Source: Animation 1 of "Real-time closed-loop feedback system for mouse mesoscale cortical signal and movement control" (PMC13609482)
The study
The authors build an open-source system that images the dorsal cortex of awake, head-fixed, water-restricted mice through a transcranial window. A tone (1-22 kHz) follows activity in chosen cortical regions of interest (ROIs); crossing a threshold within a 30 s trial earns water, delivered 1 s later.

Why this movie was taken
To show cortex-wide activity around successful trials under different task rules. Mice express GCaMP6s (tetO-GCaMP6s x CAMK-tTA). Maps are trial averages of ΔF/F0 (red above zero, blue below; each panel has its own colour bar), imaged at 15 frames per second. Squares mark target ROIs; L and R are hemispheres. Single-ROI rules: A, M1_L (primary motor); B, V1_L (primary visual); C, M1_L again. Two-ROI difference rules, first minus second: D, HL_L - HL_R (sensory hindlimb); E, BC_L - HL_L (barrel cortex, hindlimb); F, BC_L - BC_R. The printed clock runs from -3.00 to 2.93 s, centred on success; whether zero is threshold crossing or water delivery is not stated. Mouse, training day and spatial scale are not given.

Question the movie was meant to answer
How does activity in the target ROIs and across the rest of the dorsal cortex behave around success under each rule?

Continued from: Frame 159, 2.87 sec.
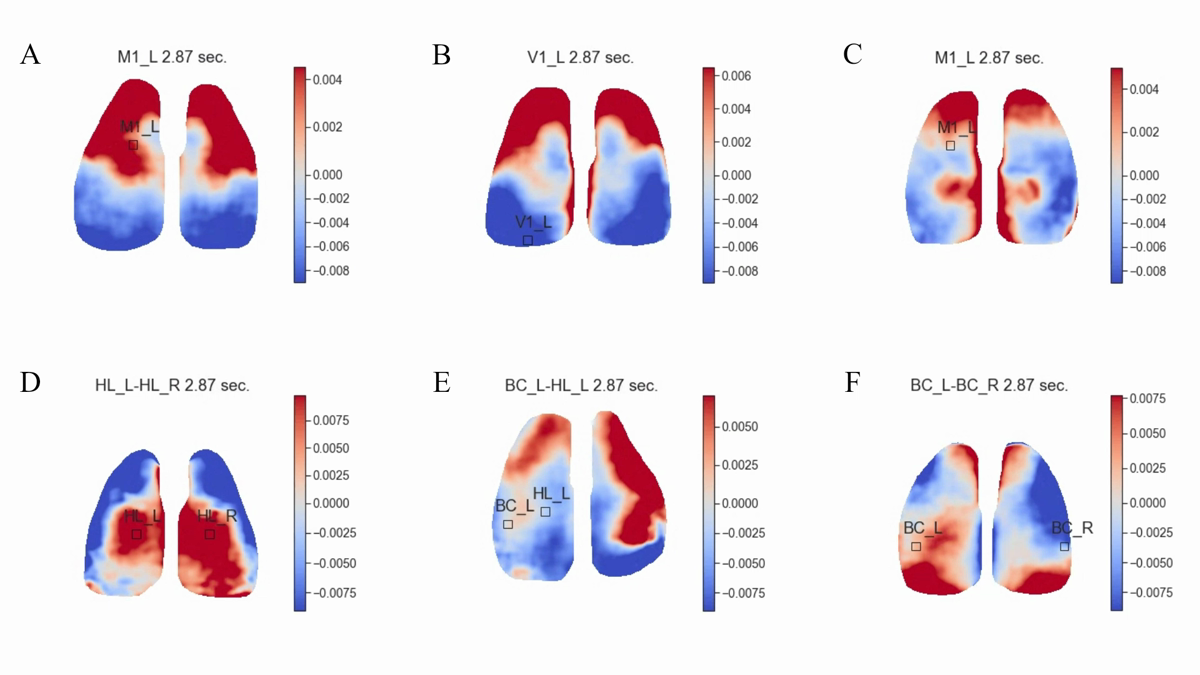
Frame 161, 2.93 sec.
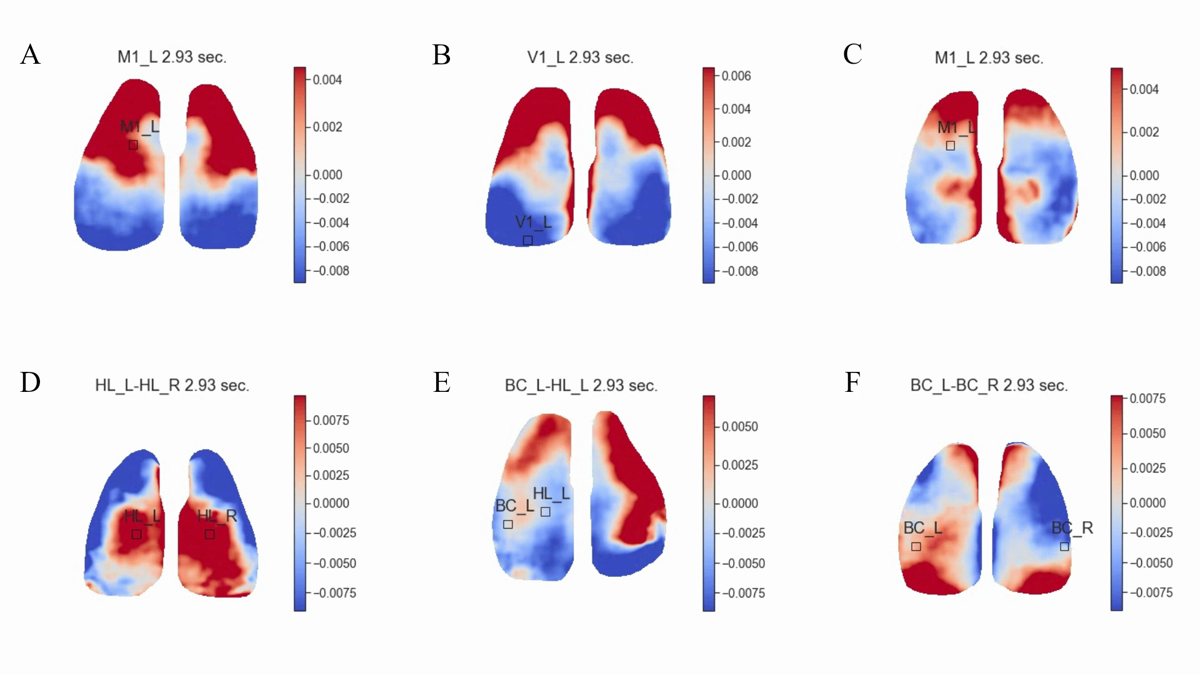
The cortex nearly holds its state in five of the averages across this single 0.07 s frame, as expected from GCaMP6s, whose signal outlasts brief changes in spiking. F is still moving: BC_R continues its recovery, from about -0.4% to -0.2%, and the left central focus fades slightly further, so BC_L's lead keeps shrinking.

The movie therefore ends without a return to a common baseline. M1_L is high within a bilateral frontal state in A but only weakly positive in C under the same rule, V1_L is at the floor in B, and both hindlimb areas are high in D. BC_L stays near zero in E, while F keeps BC_L above BC_R. Target activity three seconds after success thus does not follow from the rule alone; ongoing behaviour or arousal probably shapes it, though neither is shown. The meaning of zero remains unresolved.

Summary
In awake mouse cortex, excitatory neurons' GCaMP6s reports summed spiking with slow decay, while a tone and water make chosen activity patterns rewarding. The maps average near zero across the window, so they probably show activity relative to the whole cortex; a low region need not be suppressed. At -3 s, A and B show a frontal-high, posterior-low state. In D, HL_L rises above HL_R from about -1.4 s, with the widest gap near -0.87 s. A's M1_L builds by -0.33 s, B's V1_L saturates by -0.07 s, and E's BC_L reverses from the floor, passes HL_L by -0.07 s and saturates by 0.13 s. Strong frontal recruitment with a relative posterior decrease then dominates F (0.13 s) and D (0.27 s), with milder shifts in A, C and E. From 0.8 s, paired central foci, probably limb cortex, grow in B and C, while M1_L sinks to a low near 1.5 s in both A and C. C's activity spreads into posterior cortex by 1.6 s. D's pattern inverts by 1.87 s, and F moves the same way from 2.47 s. A's frontal state, including M1_L, returns by 2.87 s.

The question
Partly answered. Around success, target activity moves in the rewarded direction in A and B (-0.33 to 0.47 s), in E (from -0.07 s, largest from 1.07 to 1.87 s, and later carried mainly by low HL_L) and, more weakly, in C (M1_L doubling from 0.2% at -0.67 s to 0.4% at 0 to 0.27 s). D's difference is clearest from -1.07 to -0.33 s, and F's before about -0.67 s; both are absent at 0.47 s. F's later lead (from 1.87 s) follows success. The rest of cortex is never quiet: frontal, sensorimotor and posterior patterns, mostly bilateral, accompany or outlast the targets. Under the same M1_L rule, these surroundings differ between A and C even though M1_L itself follows a similar course. Trials aligned on a target's threshold crossing would show a target peak even for spontaneous fluctuations. The movie cannot show learning, trial variability or cause, because it gives averages only, with saturated scales, no behaviour and an undefined zero.

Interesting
1. D and F share a front-back state that later inverts, F entering first but leaving later. This could be licking followed by postural movement. I am confident of the pattern, but not of its cause: removing the cortex-wide signal would make front and back mirror each other, and hemodynamic or motion signal may add. Lick and body video, maps without that removal, reflectance correction and GFP control mice would test it.

2. D's hindlimb areas separate near -1 s, then rise together by 1.87 s. A common signal cannot create their difference, so homotopic coupling may be adjustable, by learned control or one-sided movement. I am moderately confident. Hindlimb tracking, yoked-reward trials and callosal silencing could separate these.

3. M1_L follows nearly the same course in A and C (correlation 0.92 over 6 s): high around zero, below zero from about 0.8 s, lowest near 1.5 s. Most other matching areas do not agree. The target may thus be set by the rule or by alignment on its own threshold, and its surroundings by behaviour. The match is clear, but two averages cannot separate control from selection. Realigning unrewarded spontaneous M1_L crossings would test it.

